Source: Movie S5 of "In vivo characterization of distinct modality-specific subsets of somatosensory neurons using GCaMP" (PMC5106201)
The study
The authors use a genetically encoded calcium indicator to record the activity of sensory neuron cell bodies in the dorsal root ganglion (DRG) of live, anaesthetised mice while stimuli are applied to the hind paw.

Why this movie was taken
It is part of the baseline testing in normal animals, with no inflammatory treatment. The exposed L4 DRG of an adult Pirt-GCaMP3 heterozygous mouse is imaged by laser scanning confocal microscopy in a single plane. Green is GCaMP3, brighter when calcium rises; its level may vary between neurons. The hind paw on the same side, out of view, receives a mechanical stimulus (2-g von Frey filament), then cold water (0°C), then hot water (55°C). In the legend's playback time these are 0–1, 1–3 and 3–5 s, so probably about the first fifth, the next two fifths and the last two fifths of the 120 frames. Acquisition was 1.54 frames per second; the movie is sped up. One panel; no clock, labels or scale bar are visible in the frames supplied.

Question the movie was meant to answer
Does the fluorescence of individual DRG neurons change during paw stimulation and, if so, in which cells and when?

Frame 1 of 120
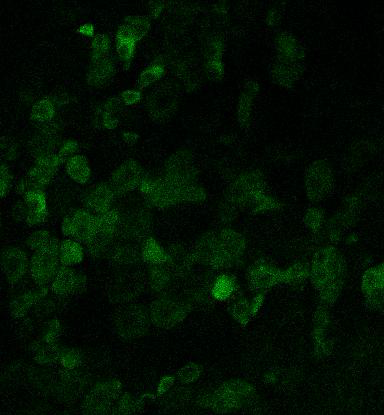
The L4 dorsal root ganglion houses the cell bodies of sensory neurons, some of which supply the hind paw. Each neuron is pseudounipolar: one branch of its axon reaches the periphery and the other enters the spinal cord, with the soma set off on a short stem. Spikes triggered in the skin pass this junction and can invade the soma, where they open voltage-gated calcium channels. GCaMP3 then reports the calcium rise, so a brightening soma is a delayed, slowed readout of firing that began in the paw. The Pirt promoter is known to drive expression across the DRG population (PMC6397562), so both small somata (mostly nociceptors and thermoreceptors) and large ones (many of them touch afferents) can be surveyed together. The experiment asks which of them answer punctate pressure, cold and heat.

Most neurons now look close to rest, their packed round or oval somata only faintly fluorescent, several with a darker centre where the indicator is probably excluded from the nucleus. A few mostly small cells are brighter, notably a compact soma below the middle of the field. One frame cannot separate higher calcium from more indicator or better focus. Dark gaps probably hold axons, unlabelled glia, vessels or neurons outside the optical plane.

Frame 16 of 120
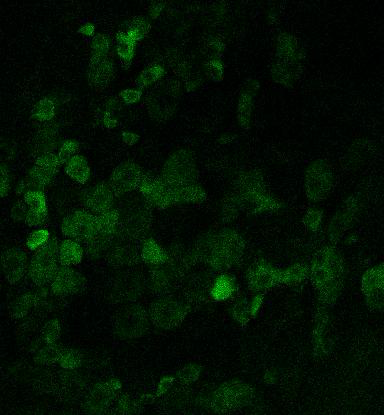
A single small neuron at the left of the ganglion has probably fired in response to the filament on the paw. Its soma was faint at first, brightened abruptly within about 2 s, was brightest about 5 s into the recording, and has since faded over several seconds without fully returning to rest. The fast rise fits calcium entering through voltage-gated channels during a spike burst; the slower decay fits pumps, exchangers and mitochondria clearing it, plus the indicator's own lag. The signal is strongest around a darker centre, as expected if GCaMP3 is mostly cytoplasmic.

Touching neighbours stay dim and in focus, which argues against tissue movement. The compact bright soma below the middle shows no abrupt change, so its brightness is a standing level, not a response. The responder's small soma suggests a mechanosensitive nociceptor, though spontaneous firing remains possible without a stimulus mark.

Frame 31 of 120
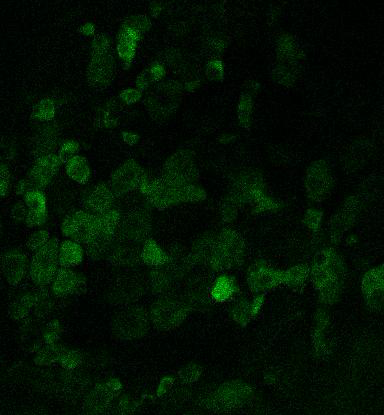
The responding neuron has cleared most of its calcium load and is back near rest. Its soma dims steadily over roughly the first 6 s of this interval, then more slowly, and is now about as faint as its neighbours, some 15 s after its peak. This smooth decline suggests that firing stopped or became sparse, letting the plasma membrane pump, sodium-calcium exchanger and uptake into ER and mitochondria outpace entry. Such recovery argues against injury, which would more likely leave calcium high, but does not prove that the filament was the trigger.

If the estimated timing holds, cold water reached the paw around frame 24, yet no soma brightens clearly in the following 4 to 5 s, including this one. Skin may still be cooling, or cold-sensitive neurons, a minority in other DRG studies, may be silent or outside this plane. Small changes among the clustered somata at the top look more like a focus shift than firing.

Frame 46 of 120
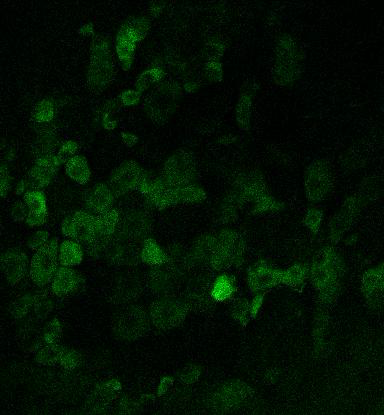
The sampled neurons stay close to rest through about 10 more seconds of probable cold stimulation: no soma shows a rise that is abrupt and then sustained, as the earlier responder's was. That cell has not visibly fired again.

If the estimated timing is right, the paw has now been in ice-cold water for roughly 14 s, so slow skin cooling becomes a weaker explanation for the silence. Cold-sensitive neurons, such as those using TRPM8, are a minority in other work and may lie outside this plane. Sparse firing could also go unseen, since GCaMP3 usually needs several spikes to give a clear somatic signal.

The small somata near the upper left change outline, and their nuclei come in and out of view, but these changes reverse from moment to moment and affect several neighbours, as expected if breathing or pulse shifts the ganglion through the optical plane. The compact bright soma remains steadily bright, so its level still does not follow the stimulus.

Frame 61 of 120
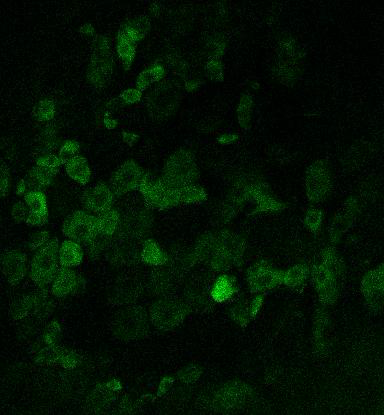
Two small neurons, far apart in the ganglion, have probably now answered the cold. One lies at the left edge of the neuron cluster, the other alone above the centre-right cells. Both are faint at the start, brighten abruptly within about 2 s, stay bright for roughly 3 s, then fade. The left one fades further, while the other is still above its starting level. Their neighbours do not brighten with them, so tissue movement is unlikely, and the near-simultaneous onset favours a shared trigger over chance spontaneous firing.

If the estimated timing holds, they responded about 16 s into the cold, so I dismissed slow skin cooling too soon; a later immersion would also fit. Their small profiles suit TRPM8-type cold receptors or cold nociceptors, although the plane may cut only the edge of a larger soma. Fading during continued cold would suggest that firing adapts, letting calcium clearance overtake entry.

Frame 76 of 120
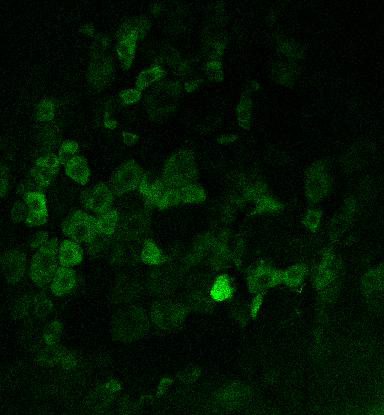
The two probable cold responders are finishing their recovery: calcium clearance now outpaces entry in both, so firing has probably stopped or become sparse. Over about 10 s, the small soma at the left edge sinks almost to background. The isolated one above the centre-right cells also dims, mostly early on, and is now only faintly visible. Neither brightens again. If the estimated timing holds, most of this recovery happened while the paw was still in cold water, which fits a transient response that adapts as skin temperature steadies. Without a stimulus mark, however, an earlier withdrawal from the cold would look the same.

By that timing, hot water has touched the paw for only 2 to 3 s, and no soma yet shows a clear rise. This is too early to call the sampled cells heat-insensitive, since skin must warm and spikes accumulate before GCaMP3 reports them. The large pale somata near the centre change outline together without a sustained brightening, so focus drift is likelier than firing.

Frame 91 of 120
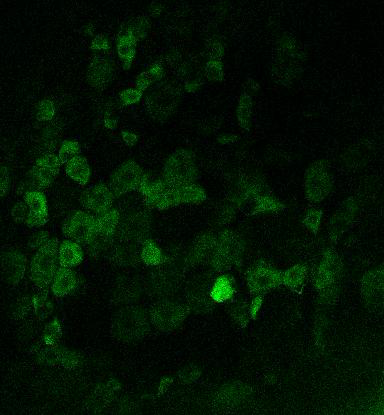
Two or three small neurons may be starting to respond to heat. For most of these 10 seconds, the sampled cells stay near rest. Then, within the last 1 to 2 s, fluorescence rises in a small profile capping a pale soma at the upper left and in one or two small somata at the lower left of the ganglion. The onset resembles the earlier responses, but this is only its first moment, so persistence must decide.

Focus remains a rival explanation, because nearby upper somata also change outline. However, they took similar shapes about 6 s earlier without the cap brightening, which favours a calcium rise there.

If the estimated timing holds, hot water arrived about 12 s ago. Heat-gated channels such as TRPV1 could then depolarise nociceptor endings, with the spikes opening calcium channels at the soma. Neither probable cold responder brightens again, so this would be a different set of cells, although most neurons remain silent.

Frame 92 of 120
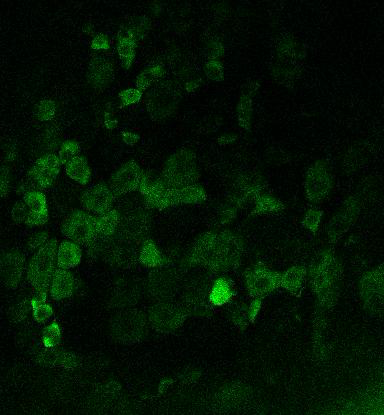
Two small neurons at the lower left of the ganglion are loading calcium quickly, which strengthens the case for a heat response. Within one frame, about 0.65 s, the upper of the pair goes from a faint partial outline to a bright ring around a dark nucleus, and the soma below it brightens too, most at its lower end. A rise this steep suggests spikes are arriving faster than pumps and exchangers can remove the calcium each one admits. A small profile touching the upper soma rises with them, perhaps a third cell, and the one at the upper left doubles the gain it made in the previous frame.

The ganglion has shifted a little, and the somata just above the pair blur around their nuclei, so focus may add to the change. Those neighbours do not brighten, however, which makes movement alone unlikely.

Adjacent cells rising together fit a shared stimulus, probably the hot water. Coupling through gap junctions is possible but less expected in this untreated animal: dye filling found none of 148 neurons coupled to other cells in young adult mice (PMC9916822).

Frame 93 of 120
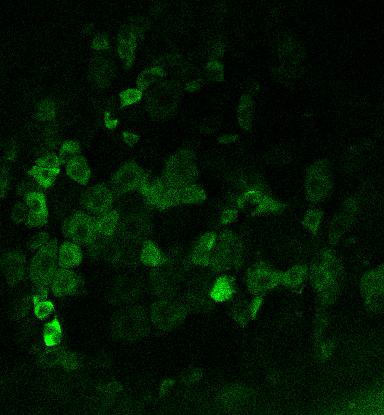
The two lower-left neurons keep accumulating calcium, so firing probably continues to outpace clearance. Over another 0.65 s, the upper soma's ring brightens around its dark nucleus, and the lower soma brightens across most of its cytoplasm, still most at its lower end. The somata just above stay dim and one blurs further, so movement alone explains this poorly. If the estimated timing holds, the paw is in hot water, and small heat-sensitive nociceptors remain the likeliest identity.

The small profile at the upper left dims sharply in one frame, much faster than the earlier responders recovered, so the shift of the ganglion probably inflated its last value. It still stands about 1.7 times above its level before the rise, so a calcium response remains possible.

More cells may be joining. A soma in the left cluster brightens in its lower half, two small somata above that cluster climb, a crescent appears around a dark centre at centre-right with a small profile beside it, and a strip brightens on a soma above the steadily bright cell. Because the ganglion is still shifting through the optical plane, only persistence would make these convincing responses.

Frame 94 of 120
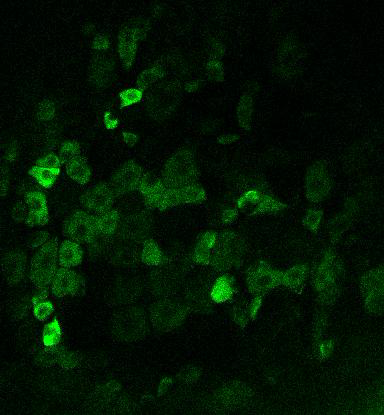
More small neurons are probably joining the heat response, about 14 s into hot water by the estimated timing. The lower soma in the left cluster brightens further around its dark nucleus, while the one pressed against it stays much dimmer. That sharp border suggests calcium is rising inside one cell rather than the whole cluster moving into focus. The crescent at centre-right also strengthens, and the strip above the steadily bright cell holds while the rest of that small soma brightens below it, so all three now have a second frame of support.

Two small somata above the left cluster brighten strongly, one around a darker centre, a faint profile at the ganglion's left edge brightens, and another soma appears far away at the lower right. Most larger, paler neurons stay unchanged or dim slightly, which argues against a general gain in brightness. Scattered small cells rising within about a second fit several nociceptors reaching threshold as the skin warms.

In the lower-left pair, the upper neuron has stopped rising, as if entry and clearance balance or the indicator is nearing its limit, whereas the lower one still gains about a sixth.

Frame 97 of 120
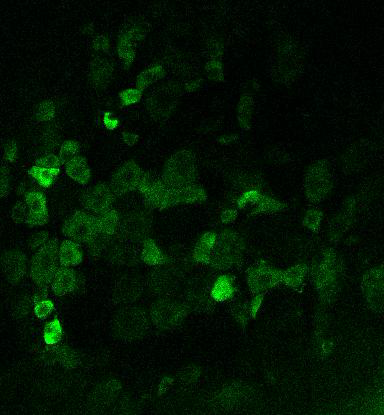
Most of the probable heat responders are holding their calcium high, so spikes probably keep arriving about as fast as pumps and exchangers clear the load. Over about 2 s, the lower-left pair and the small soma above the steadily bright cell stay bright, while the lower soma of the left cluster and the centre-right crescent reach their peaks and have only begun to fall. This persistence strengthens the case for responses in the last three, which had only two frames of support.

The two small somata above the left cluster now diverge. The lower one peaks and stays bright, while the upper one holds briefly, then loses about half of its rise over the last two frames. It may be firing less, though its nucleus also becomes less distinct and the soma touching it sharpens, so a focus shift may contribute.

The small soma at the lower right loses nearly half of its rise within one frame, faster than the earlier recoveries, but then holds most of the remainder. Focus probably sharpened its peak, yet the remaining signal supports a real response.

The small profile at the left edge keeps brightening, so it joins the probable responders. By the estimated timing, hot water has been on the paw for about 16 s, and most sampled neurons remain unresponsive.

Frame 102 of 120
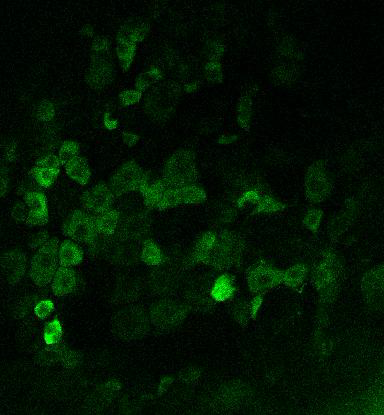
Most heat responders are now recovering, while the lower-left pair still holds its calcium high. Over about 3 s, the lower soma of the left cluster loses nearly half of its rise but still clearly outshines the soma pressed against it. Of the two small somata above the cluster, the upper is back at rest and the lower has lost about two thirds of its rise. The small profile beside the centre-right crescent is almost back to rest as well. The cluster neighbours keep their brightness, so bleaching or a general loss of signal is unlikely. This gradual fall fits clearance overtaking entry as spikes slow, and it makes focus a lesser part of the upper small soma's dimming than I suggested. The centre-right crescent and the small soma above the steadily bright cell weaken more modestly.

The lower-left pair stays bright, with at most slight dimming. These cells may still be firing, or they may carry enough calcium to keep GCaMP3 near its limit and hide an early decline.

By the estimated timing, hot water has been on the paw for nearly 20 s. Desensitisation of heat-gated channels or spike adaptation could explain the uneven recovery, but so could removal of the water, which is not marked.

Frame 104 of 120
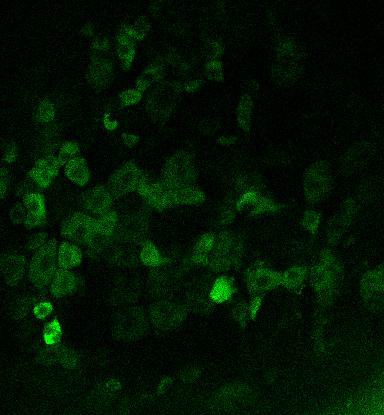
The heat responders are mostly continuing the recovery already under way, and no new cell clearly joins over these 1.3 s. In the lower soma of the left cluster, fluorescence drops again to about a quarter of its peak rise, so calcium clearance is bringing it toward rest without having finished. The centre-right crescent also fades slightly.

The lower-left pair may be starting to diverge. The upper soma's ring is a little weaker, while the lower soma stays bright, as if its spikes still match clearance or its indicator remains near its limit. The difference is small, and the ganglion is moving through the optical plane again: the two somata just above the pair show clear dark nuclei, then lose them within a frame without a lasting brightness change. Focus could therefore account for the upper cell's dimming.

A mid-field soma shows a short tapered extension, perhaps the base of its axon stem entering the plane, rather than a calcium response.

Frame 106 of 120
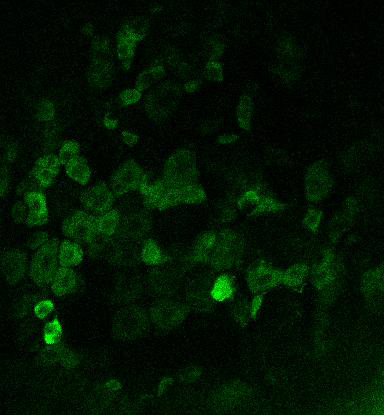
The sampled neurons show no new heat response over these 1.3 s; calcium in the earlier responders is either holding or continuing to fall. Both lower-left neurons remain bright, and the upper one's ring is at least as strong as before around its dark nucleus. I therefore withdraw the suggestion that the pair was diverging: that slight dimming was probably focus. Some 10 s after their rise, spikes may still be matching clearance in both, or GCaMP3 may be near its limit.

The centre-right crescent becomes thinner and weaker, and the small soma above the steadily bright cell and the profile at the left edge dim too, which fits clearance continuing to outpace entry. Outlines also change as the ganglion shifts, however, so the loss cannot be assigned to calcium alone. The large pale soma near the centre gains a sharper edge, as expected from movement through the optical plane. The small curved profile at the upper left, the lower of the two responders above the left cluster, shrinks as it nears rest, so recovery and focus probably both contribute. By the estimated timing, hot water has been on the paw for about 22 s.

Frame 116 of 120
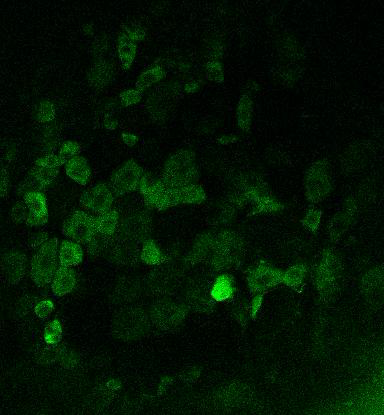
Calcium clearance now outpaces entry in the lower-left pair, the most persistent of the probable heat responders. Both neurons dim slowly at first, then faster over roughly the last 3 s, until each keeps about half of its rise; the lower soma's lower end remains brightest. The somata just above them hold their brightness as their nuclei sharpen, and the steadily bright soma does not fade, so bleaching or movement alone is unlikely. Both cells are still above their pre-response level, some 16 s after their rise, so recovery is incomplete.

The centre-right crescent loses its distinct outline and nearly merges with the tissue around it, and the small soma above the steadily bright cell returns almost to rest, mainly through continued clearance, with some focus shift. No new cell clearly responds. Hot water has been on the paw for about 28 s by the estimated timing, but in related work with cold water the paw is dipped only transiently (PMC6397562), so it may already be out. Desensitising heat-gated channels, spike adaptation or that unmarked removal could each explain the decline. That both neighbours decline in parallel fits a shared cause.

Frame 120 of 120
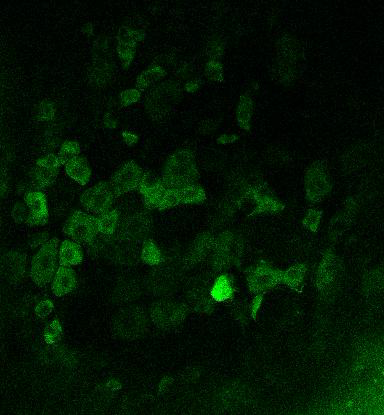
The lower-left pair continues its recovery as the recording ends: over about 2.6 s, calcium clearance further outpaces entry in both neurons, which fall from about half to about a quarter of their rise. The upper soma dims until its ring is no brighter than the somata just above, and the lower one fades too, keeping its brightest signal at its lower end. Those neighbours hold their levels and the steadily bright soma does not fade, so bleaching is an unlikely cause. Some 18 s after the rise, this decline suggests that firing has become sparse or stopped, although removal of the hot water remains possible.

No new neuron clearly responds; the joined somata right of the steadily bright cell change outline reversibly, as expected from focus shifts.

Across the movie, one small neuron probably answered the filament, two the cold and about ten the heat, with two more heat candidates doubtful and no cell clearly answering two stimuli. That fits sparse, largely separate responses in a normal ganglion, but one plane and one unmarked trial cannot establish each cell's tuning.

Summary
Spikes evoked in the paw can reach sensory-neuron somata in the L4 ganglion and open calcium channels there; GCaMP3 brightens, then fades as pumps, exchangers and organelles clear the calcium. Most neurons stayed near rest throughout. One small neuron on the left peaked about 5 s into the recording, probably answering the filament, and recovered over about 15 s. Two distant small neurons brightened near 30 s, within the estimated cold period, stayed bright for some 3 to 5 s, then faded. From about 58 s, within the estimated heat period, about ten small neurons scattered across the ganglion reached half of their rise within roughly 1.3 s of each other; two further profiles are doubtful. Most had lost half of their rise within 3 to 8 s. The adjacent lower-left pair kept half of it for about 15 s and still held about a quarter at the end (77 s). Fading probably reflects adaptation, desensitisation or the stimulus ending, which is unmarked. Breathing, pulse or handling probably caused many outline changes.

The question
Partly answered. Individual neurons do change fluorescence, and neighbours that stay dim make movement alone an unlikely cause. One small neuron responded in the filament period (onset frame 6, peak frame 8), two in the cold period (onset frame 47) and about ten in the heat period (onset frames 91–94). The lower-left pair is clearest, comparing frames 61, 93, 102 and 120. No neuron clearly answered two stimuli. Linking each response to its stimulus relies on estimated timing, by which cold and heat responses lag by 12 to 15 s. Their onsets instead fall 27 and 29 s apart; a related protocol leaves at least 30 s between stimuli (PMC8320254), so brief applications shortly before each onset may fit better than long immersion. With one trial, one plane and a shifting ganglion, spontaneous firing, missed cells and true modality tuning cannot be settled.

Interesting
1. The adjacent lower-left neurons rise almost together and fade together. About eight other, mostly scattered cells rise in the same 2 s, so shared heat drive is likeliest. Coupling is possible but was absent in dye-filled neurons of young adult mice (PMC9916822; low confidence). Repeating heat with a gap-junction blocker, or stimulating one cell alone, would test this.

2. Long signals belong to that pair, not to heat in general: about 15 s above half of peak, against 3 to 8 s in the other heat responders, 7 s in both cold cells and 6 s in the filament cell. The pair may fire longer, clear calcium more slowly, or hold GCaMP3 near its limit (high for the difference, low for the cause). Logging skin temperature while recording spikes would separate these.

3. The compact, steadily bright soma shows no stimulus-locked change or dark nucleus, but brightens slowly by about 60% across the movie. Several nearby somata also gain while cells at the top of the ganglion dim, so slow focus drift probably contributes. Its high level may reflect resting calcium, heavy expression with indicator in the nucleus, or early damage (low confidence). A z-stack with a calcium-independent reference fluorophore, a nuclear stain and a viability dye would test this.

